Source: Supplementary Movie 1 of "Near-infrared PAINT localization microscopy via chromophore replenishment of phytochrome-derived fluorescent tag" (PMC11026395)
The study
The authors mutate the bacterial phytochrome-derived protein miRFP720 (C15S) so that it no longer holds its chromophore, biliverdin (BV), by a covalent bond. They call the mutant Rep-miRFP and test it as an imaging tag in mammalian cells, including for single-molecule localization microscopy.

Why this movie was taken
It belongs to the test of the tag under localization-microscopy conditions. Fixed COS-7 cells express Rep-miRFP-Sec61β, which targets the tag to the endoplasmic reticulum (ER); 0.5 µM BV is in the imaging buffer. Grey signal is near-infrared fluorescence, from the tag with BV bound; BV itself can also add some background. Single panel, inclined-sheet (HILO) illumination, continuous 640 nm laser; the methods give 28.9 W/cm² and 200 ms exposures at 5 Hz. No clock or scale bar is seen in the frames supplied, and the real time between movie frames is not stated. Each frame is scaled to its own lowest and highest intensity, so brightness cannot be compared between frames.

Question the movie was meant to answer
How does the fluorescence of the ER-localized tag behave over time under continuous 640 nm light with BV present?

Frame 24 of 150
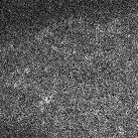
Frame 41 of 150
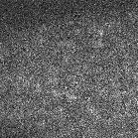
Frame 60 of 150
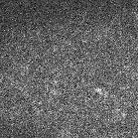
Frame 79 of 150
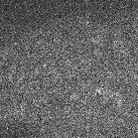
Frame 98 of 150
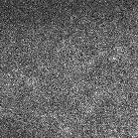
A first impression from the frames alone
Emitter arrivals stay steady while the hidden ER ensemble keeps shrinking. Seen: in the notes' measurements, residual ER contrast relative to noise drops by about a quarter, a third and another quarter over successive intervals up to frames 51-60. Clear foci do not decline and stay at roughly one to two per frame to the end. Inference: if the foci were only the bright tail of the initially loaded tags, they should become rarer along with the ensemble. The two signals may therefore come from different pools: a slowly bleaching residue, perhaps weakly lit or out-of-focus loaded tags, and a renewable supply of short-lived emitters such as tags refilled with buffer biliverdin (BV). A bias is possible, because foci are easier to detect as the ensemble fades, which could hide a real decline.

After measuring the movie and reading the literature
Glowing tag fades, then settles with steady blinks
In one filmed cell under red light, the tagged network fades for about 50-60 frames and then nearly stops fading, while brief flashes fall by less and then continue with no clear trend, much as the authors report for a tag that picks up fresh pigment.

The tag in this movie holds its pigment, biliverdin, without a covalent bond, so a bleached tag can in principle be refilled from the buffer. The first reader proposed that flashes stay steady while the hidden ER signal keeps shrinking, and took this as a hint of two pools. The deciding test, flash counts with and without biliverdin, cannot be run on the supplied movies. What follows is one cell.

The 354 flashes are genuine: nearly absent in inverted images, absent from the cell-free corner, and placed on the ER seen at the start. Detection bias is not the reason for their persistence from frame 17 on, since implanted flashes of moderate brightness are recovered equally well throughout.

Neither half of the contrast holds as worded. The ER signal falls from 0.168 to 0.073 between frames 16-20 and 51-60, then loses only about a fifth to frame 150. The flash arrivals also fall before frame 60, to 0.38 of their rate (0.18-0.78), and then show no significant trend, though a late decline of up to half is not excluded. Flashes do fall less than the ER signal: a proportional rate fits worst, a floor plus a proportional part best, and a constant rate is not excluded. Movie 3 repeats only the steady phase.

Two late pools are not needed. Clear flashes make up about a tenth of the late ER signal, and bright emitters could not supply the rest without far more flashes. I first took that as proof of a quiet residue. A further simulation went against it: one population of many dim, brief events supplies the whole ER signal and gives 2.53 flashes per frame against 2.64 seen, with the right flicker. It makes too few long or very bright flashes, so it is not a full description, but a static residue plus bright flashes fits those features no better. The movie cannot choose between them.

The main result is already the authors' own. They state that single emitters persist in an equilibrium between bleaching and new holoprotein, plot flat counts for 60 minutes in four fields, show recovery linear in biliverdin, plot an ER-specific decay to a plateau, and show exhaustion when biliverdin is limited. The related tag UnaG shows an initial decline to about half and then a stationary number.

I conclude that this is an ordinary approach to a renewal equilibrium, reported in the source. The fading and the flashes are seen; refilling as their cause is inferred from the paper.

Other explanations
1. Foci only the tail of the originally loaded tags: about 5% as sole account. For: foci and ensemble fall together before frame 60. Against: proportional model is worst; 60 min of flat counts in the paper.
2. Two separate late pools, quiet residue plus renewed emitters: about 25%, compatible with the main account. For: masking clear foci removes only 7-12% of late ER signal; static plus emitters reproduces foci and variance (2.8-3.0 and 11.4-12.8). Against: one dim population does as well and fits brightness better. Upper quadrants fade more slowly (frames 7-14 keep 0.36-0.39 of frame 1 against 0.17-0.19) and have few foci (49 vs 305), as weaker light there would give.
3. Detection artefact of a fading background: about 3% after frame 17 (flat noise and recovery). Earlier frames are unusable: 31% of frame 1 pixels are zero.
4. Nonspecific BV blinking as most foci: about 7%. Rare spots occur outside the cell in Movie 3; ER placement argues against it, but no untagged cell was counted.
5. Codec ghost of frame 1: about 2%. The late pattern follows frames 7-14 (weight 0.54), not frame 1 (0.04) once both are fitted.

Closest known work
PMC11026395 (source; text passages and figures opened): same tag, same field, equilibrium stated and steady counts plotted. Nothing in the main finding is left as new; only the early 30 s course is unplotted.
PMC6959352 (UnaG, passages opened), the nearest independent result: non-covalent bilirubin tag on Sec61beta, off-rate set by light, on-rate linear in ligand, and localized molecules that 'decreased initially, but it settled to an almost stationary state with roughly half of the initial number'. Same course; differs in tag, colour and live cells.
PMC8093618 (eUnaG, passages opened): ligand-controlled renewal; no early time course in the passages read.
PMC5615068 (Y-FAST, passages opened; abstract): renewal lowers apparent bleaching; no emitter rate seen.
Seen only in search results: PMC7986781, PMC9912333, PMC10480660 (exchangeable labels).

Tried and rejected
Quiet pool of about three quarters of the late ER signal: withdrawn after the dim-emitter simulations; a check had only tested mean peaks of 20 and above. Bright emitters supplying all of it: rejected (15.6 foci and variance 66 with broad placement, 6.2 and 58 on ridges). Static plus bright emitters: matches counts and variance but makes foci too bright (95th percentile 77-82 vs 44.6) and too long (0.40-0.43 multi-frame vs 0.26). Neither simulation family fits everything; the grids are small (3 repeats).
Absolute brightness from single-frame photon transfer: unstable (gain 0.14-1.6 late), so no frame 1 to plateau ratio is claimed. Frames before 17: gain and clipping change. Periodic compression error in frames 61-150: projection periodogram peak is 4.7 times the mean (period 4.3 frames), unremarkable for that many bins; frame-to-frame sharpness varies little (20.69 +/- 0.17). Counts are not over-dispersed (variance/mean 1.05). Two scripts stopped on errors and were rerun (18 and 27).

